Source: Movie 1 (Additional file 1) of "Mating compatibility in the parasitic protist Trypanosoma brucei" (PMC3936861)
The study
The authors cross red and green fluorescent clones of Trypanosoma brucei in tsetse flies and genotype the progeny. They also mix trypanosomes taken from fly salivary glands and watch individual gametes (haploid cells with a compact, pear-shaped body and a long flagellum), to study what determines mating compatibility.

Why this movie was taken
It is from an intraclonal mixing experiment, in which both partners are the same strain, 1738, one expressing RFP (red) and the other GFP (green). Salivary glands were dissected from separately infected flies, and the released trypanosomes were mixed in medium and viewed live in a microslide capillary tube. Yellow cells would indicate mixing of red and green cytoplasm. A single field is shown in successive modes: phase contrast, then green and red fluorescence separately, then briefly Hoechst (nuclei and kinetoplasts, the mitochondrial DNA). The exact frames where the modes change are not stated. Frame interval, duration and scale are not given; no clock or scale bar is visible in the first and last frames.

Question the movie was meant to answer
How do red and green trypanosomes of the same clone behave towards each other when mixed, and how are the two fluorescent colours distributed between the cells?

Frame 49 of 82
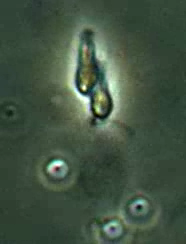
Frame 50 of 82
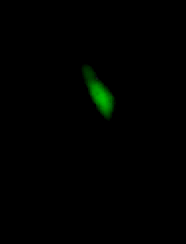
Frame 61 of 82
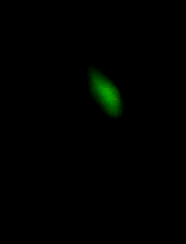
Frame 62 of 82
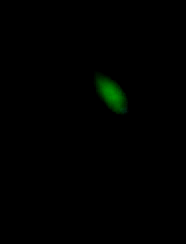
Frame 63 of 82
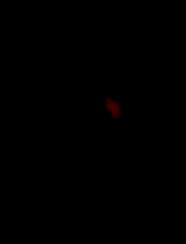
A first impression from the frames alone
One round body travels toward the trypanosome pair while its neighbours stay put. My notes treated the round bodies as fixed. On the sheets, one moves: it jitters slightly in phase contrast, then sits progressively closer to the pair in frames 68, 73, 75 and 78. Its net shift is roughly half a trypanosome body length, while the other two barely move, so stage drift or bulk flow is unlikely. A beating flagellum could be pulling or drawing it in, a small neighbouring cell could be pushing it, or it could be loose debris in a local current. It may also be a rounded-up parasite rather than inert debris. This weakens the notes' use of all the round bodies as stationary references.

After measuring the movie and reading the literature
A loose round particle wanders beside mating trypanosomes
One of three small round particles near one pair of trypanosomes really moves while the other two stay put, but with unknown and uneven timing we cannot say whether it drifted freely, was carried by a slow current or was stirred by the cells, and the pair itself also moved towards it.

What speaks against the plainest reading comes first. No clock, bead control, cell-free field or second movie exists, so no cause could be tested. In the overlay frames the body's step variance is 16 times that in phase, and 7 of 8 steps within one imaging mode point up the image, towards the pair's side (P=0.004, chosen after viewing). With all ten steps it is 7 of 10 and P=0.22.

The observation itself holds. One of three round bodies shifts 38.7 px between frames 49 and 78, while its two neighbours end within 3 px of where they were. Stage drift is excluded. The notes should not use this body as a fixed mark. The other two are usable, but codec copying makes their stillness between some overlay frames uninformative.

In phase the body wanders without drift or memory, well above the scatter of its neighbours. It was therefore loose before the apparent journey. Confinement is hinted at but not significant (P=0.07).

'Travels toward the pair' also leaves out the pair. The upper cell's posterior tip dropped from y=31 to y=82-108 in the same interval. Within frames 73-78 the gap between the green cell's lower end and the body went from 61 to 50 and back to 67 px.

Why are overlay steps larger? Longer intervals from fluorescence exposure or editing are likely: the cell's median tip step also rises, from 4.1 to 15.3 px, although its rms does not because of tracking errors in phase. Slow local flow is possible, since still neighbours may be stuck to the glass. Flagellar stirring is possible too; the phase test found no relation with tip position, but the proxy is weak and the pair was then far away.

No GFP, RFP or Hoechst signal is visible in the body at 20-fold gain, with clipped blacks. A living fluorescent parasite is unlikely. The material is spilled gland content, and the companion paper stresses its debris. Figure 6C shows similar refractile particles near fixed cells.

The source paper passages read do not mention the bodies. Trypanosomes displacing beads and flagellates stirring colloids are published, so even an active cause would be of a known kind.

Committed view: one loose particle, passively moved, about 65% (thermal alone 50%); stirring by the pair about 25%. Active capture by gametes is not shown.

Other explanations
1. Flagellar stirring by the pair (about 25%). For: the pair moved nearer as B's steps grew; the in-mode bias towards it; beads are displaced by trypanosomes (PMC3499580). Against: in phase, tip position is unrelated to B's step size (rho 0.03, p 0.84) or vertical step (rho 0.06, p 0.72), n=43, but the tip proxy picks up other dark pixels and the pair was far away then; the separation does not keep falling in 73-78. No contact seen in visible frames; flagella are mostly invisible in the overlay.
2. Slow local flow carrying only unstuck objects (about 15%). For: 7 of 8 in-mode steps agree; the dark neighbour's darkest point also rises from about y=238 to 222 in frames 34-49. If L and R are stuck, their stillness does not exclude flow. Against: the pair moved the opposite way, but it swims.
3. Push by the dark neighbour (about 5%). For: beside B in 46-49; a faint spot lies between B and R in 73. Against: not seen in 74-78; B wanders before it is close. Its 14-25 px distances come from a search limited to one side of B, so are approximate.
4. Tether or active pulling (about 3%). No link seen; dark frames cannot exclude it.
5. Rounded-up parasite or swap of labels (about 2%). No visible GFP, RFP or Hoechst signal at 20x gain, with clipped blacks; a swap with a different particle during 50-67 cannot be ruled out entirely. Stage drift is excluded by L and R across mode changes.

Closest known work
Nearest: PMC3499580 (opened, passages). Trypanosomes displace beads (about 2 um in 30 ms; at least 5 pN). Same: particle near a trypanosome flagellum. Differs: direct fast displacement with controlled beads; here no contact or flagellum-linked step.
PMC4992151 (opened, passages): Chlamydomonas moves 1 um colloids by Brownian motion, far-field loops and rare entrainment jumps (mean 12.6 um). Same: quiet wander followed by larger displacement. Differs: other organism, free swimmers, calibrated time.
PMC3928991 (opened, passages): companion gamete study; spill-out rich in fly tissue and debris, flagella draw cell bodies together. No particle motion in passages read.
PMC4955137 (not opened; title and opening only).
What is left as new: only an uncalibrated single example of a particle moving near an interacting pair; no new mechanism.

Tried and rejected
Intensity centroids were biased by focus and failed at frame 77; replaced by radial-symmetry centres and reseeded centroids. Whole-pair angle unreliable in phase because thresholding merges or splits cells. Posterior-tip clock has several false jumps, so its rms (18.0 phase, 18.8 overlay) shows no difference and only the medians do. Flagellar-tip proxy saturates at, and mixes in, other dark pixels. My first direction test (P=0.22) used all overlay steps; dropping mode-change steps gives P=0.004, so I lowered the thermal-only probability from 75% to 50%. Bulk flow, first dismissed because L and R are still, is restored as a rival because they may be stuck. Frame interval not recoverable from the PNGs.

